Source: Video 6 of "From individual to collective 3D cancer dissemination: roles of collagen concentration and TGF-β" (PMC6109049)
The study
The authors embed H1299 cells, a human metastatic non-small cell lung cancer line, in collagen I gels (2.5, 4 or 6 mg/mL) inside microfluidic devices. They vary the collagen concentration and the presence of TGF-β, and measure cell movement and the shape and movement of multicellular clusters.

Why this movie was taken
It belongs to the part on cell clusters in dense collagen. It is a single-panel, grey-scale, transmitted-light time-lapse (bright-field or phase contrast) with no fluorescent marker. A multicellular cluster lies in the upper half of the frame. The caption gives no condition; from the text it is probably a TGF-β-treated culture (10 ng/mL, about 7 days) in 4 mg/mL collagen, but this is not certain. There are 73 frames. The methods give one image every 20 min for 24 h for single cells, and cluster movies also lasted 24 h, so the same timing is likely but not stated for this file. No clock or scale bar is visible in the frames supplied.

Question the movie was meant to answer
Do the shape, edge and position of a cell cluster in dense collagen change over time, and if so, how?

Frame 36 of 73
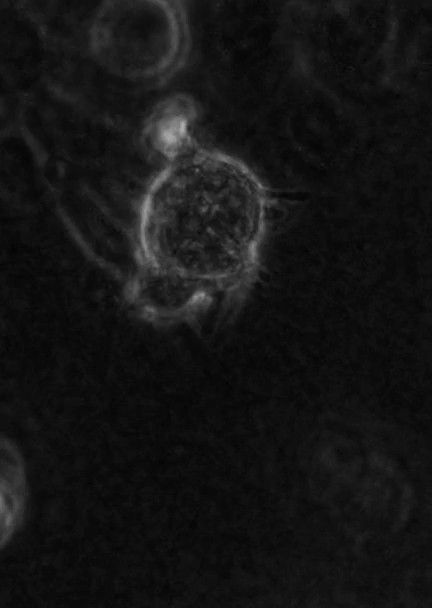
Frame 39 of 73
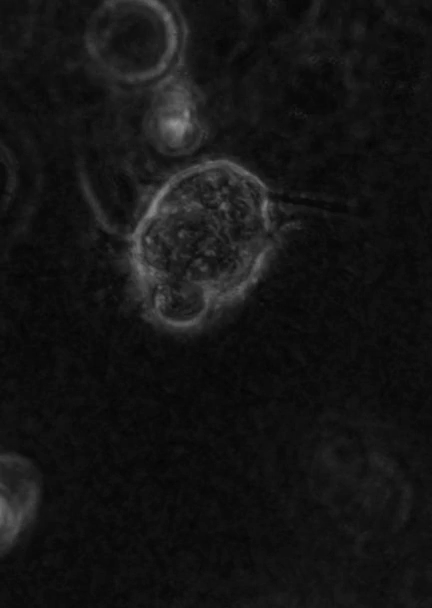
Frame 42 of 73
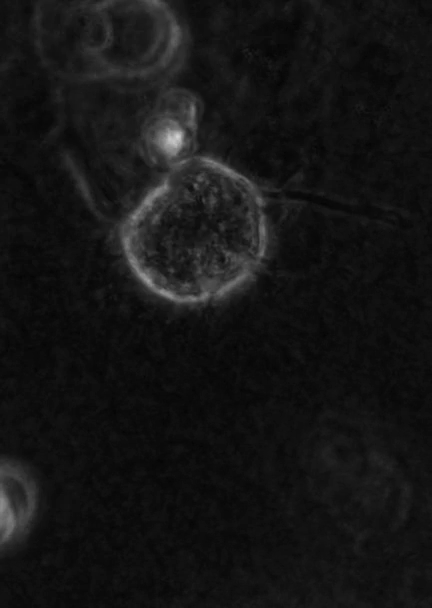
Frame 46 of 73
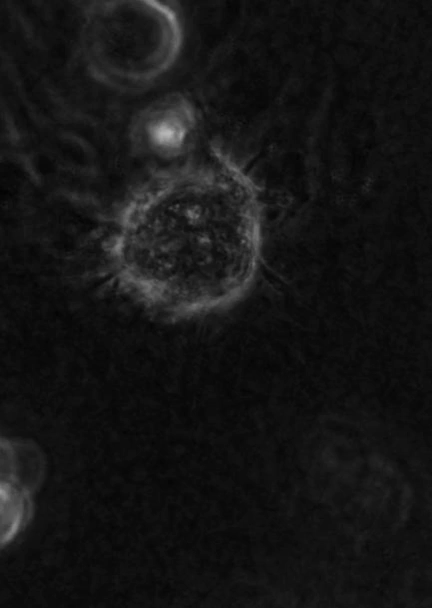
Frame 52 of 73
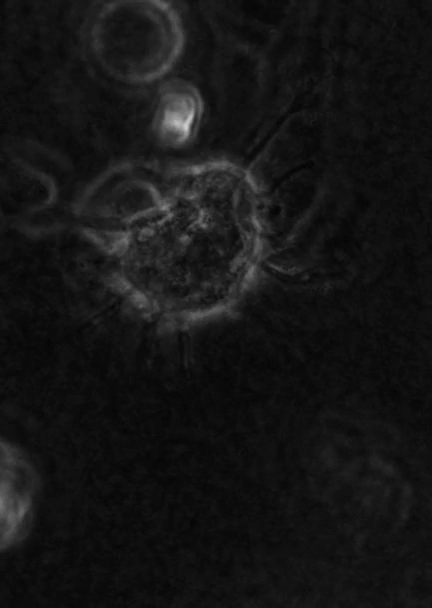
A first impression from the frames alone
The cluster shifts from lobed, cleft-based reshaping to many long strands and finally concave arcs. Up to about frame 33 the edge is mostly smooth or lobed, with one long strand at a time. Strands then return, become numerous in frames 48-58, and the body ends tapered, with arms and inward-curved edges (66-73). Beneath the alternation of smooth and ragged edges there is a largely one-way trend from rounded and weakly anchored to strongly anchored. In single cells such a change resembles an amoeboid-to-mesenchymal shift. A whole cluster making it within this movie is less expected if the culture was already several days old. Progressive matrix remodelling, TGF-β response, phototoxicity or slow focus drift could all contribute.

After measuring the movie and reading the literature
Cancer cell ball sprouts arms and becomes star-shaped
In one filmed ball of lung cancer cells in collagen, the outline goes from round or lobed to spiky and then to a tapered, star-like shape, a change the source paper itself describes and shows.

First, what cannot be claimed. This is one cluster in one focal plane. When its own slow fluctuation is kept in the null, the change at frame 34 does not beat chance for strands (0.14-0.27) or solidity (0.42); only eccentricity does (0.015). No test of anchoring, force, matrix remodelling or an amoeboid-to-mesenchymal switch can be run on these images.

What is seen: a ball of H1299 cells begins rounded and lobed and ends tapered, with a few arms and inward-curved edges between them (1 of 1 cluster). Until about frame 33 it usually shows one sharp strand at a time; many are present in 53-62. Circularity falls from 0.75 in 2-33 to 0.62 from frame 48, and eccentricity rises from 0.54 to 0.67. With every visible arm direction scored except the debris and the blurred left side, strands crossing 24 px from the body go from 1.2 early to 7.8 in frames 55-60 and 6.4 at the end.

My first report said that strands fall by more than half after the peak. The wider count shows that this was largely due to sectors I had left out, so the fall is weak. The first reader's 'largely one-way' is therefore not refuted by it, but not shown either: the cluster grows rounder over frames 2-33, and a smooth edge returns at 40-43. Blurred arm-like shapes from frame 1 mean that early anchoring cannot be judged. Focus drift is an unlikely sole cause: an out-of-focus ring is only weakly related to strand count.

Among three cluster movies, only this one shows the change. Video 4 stays round; the raw count on it was as high as part of this movie, but the normalised and strict scores separate the two. Video 5 is branched from its first frame.

The source paper already reports the change. It cites Video 6 for clusters that move from expansive growth to strand migration, with protrusions first and pulling later. Fig. 3D prints this very cluster; by eye, day 4 is frame 1 and day 5 is frame 66, so the culture was younger than assumed. Its printed 0.19 eccentricity differs from the 0.58-0.66 measured here.

Delayed strand invasion, TGF-beta-driven protrusions, and competition between surface tension and pulling are known in other carcinoma cells. What is left is a time course and a late concave outline in one cluster. Real in outline, unproven as one-way, and already in the source paper.

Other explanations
1. Change of focal plane or z-movement bringing existing arms into view. For: blurred arms from frame 1; single plane; ring radius correlates weakly with frame (-0.36). Against: ring width and peak nearly unrelated to strand count (0.09), and the body outline itself deforms. Sole cause 0.07; contributor to the low early count 0.4.
2. Cells from other planes crawling on or joining the cluster at left. For: close contact in checks. Against: strands also at right and below. Sole cause 0.03; contributor 0.15.
3. Phototoxicity or death. Against: active protrusion to the end, and Video 4 with the same number of frames stays round (1 cluster). 0.03.
4. Whole-cluster amoeboid-to-mesenchymal switch. Lobes look like multicellular bulges; no blebs and no marker shown. Not separable from ordinary onset of strand invasion. 0.1.
5. Alternation of smooth and ragged edges without a trend. For: null fractions 0.14-0.42 for strands and solidity. Against: eccentricity 0.015, wide count rho 0.74, star shape only late. 0.15.

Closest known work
PMC6109049 (source, opened): nearest; same cluster, same conversion, same protrusions-then-pulling account. Left over: only a time course and the late concave edges, in one cluster.
PMC11665421 (passages opened): A549 and MV3 spheroids in collagen and GelMA; delayed onset of invasion, compact to strand-like states, TGF-beta gives protrusions from A549 spheroids in 8 mg/mL collagen. Different cells, scored by radius.
PMC3534040 (passages opened): TGF-beta makes A549, Panc-1 and MKN-1 cells extend long protrusions in collagen gel over 7 days; microtubule-based, not blocked by MMP inhibitors. No per-cluster time course.
PMC11078555 (passages opened): surface tension keeps clusters compact, bipolar contractility pulls cells into collagen; an interplay, not a binary switch. Breast cancer spheroids on top of collagen.
PMC10605924 (abstract only): long 30-100 micrometre protrusions from spheroids into collagen.

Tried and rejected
My own claim that strand number clearly falls after frame 62: mostly withdrawn, because the narrow sector left out the lower-left arm and part of the upper-right one. First outline merged the cluster with the body above it. The second mask clipped the cluster's top and kept only as outline for the strict detector. The 10 px score counts edge fringes (5-9 on the smooth Video 4 cluster). The raw 24 px count is not comparable between movies; length-normalised and strict scores used instead. Focus drift as full explanation and frame splicing rejected. Searches on concave arcs and on collective amoeboid-mesenchymal switching gave no closer case.

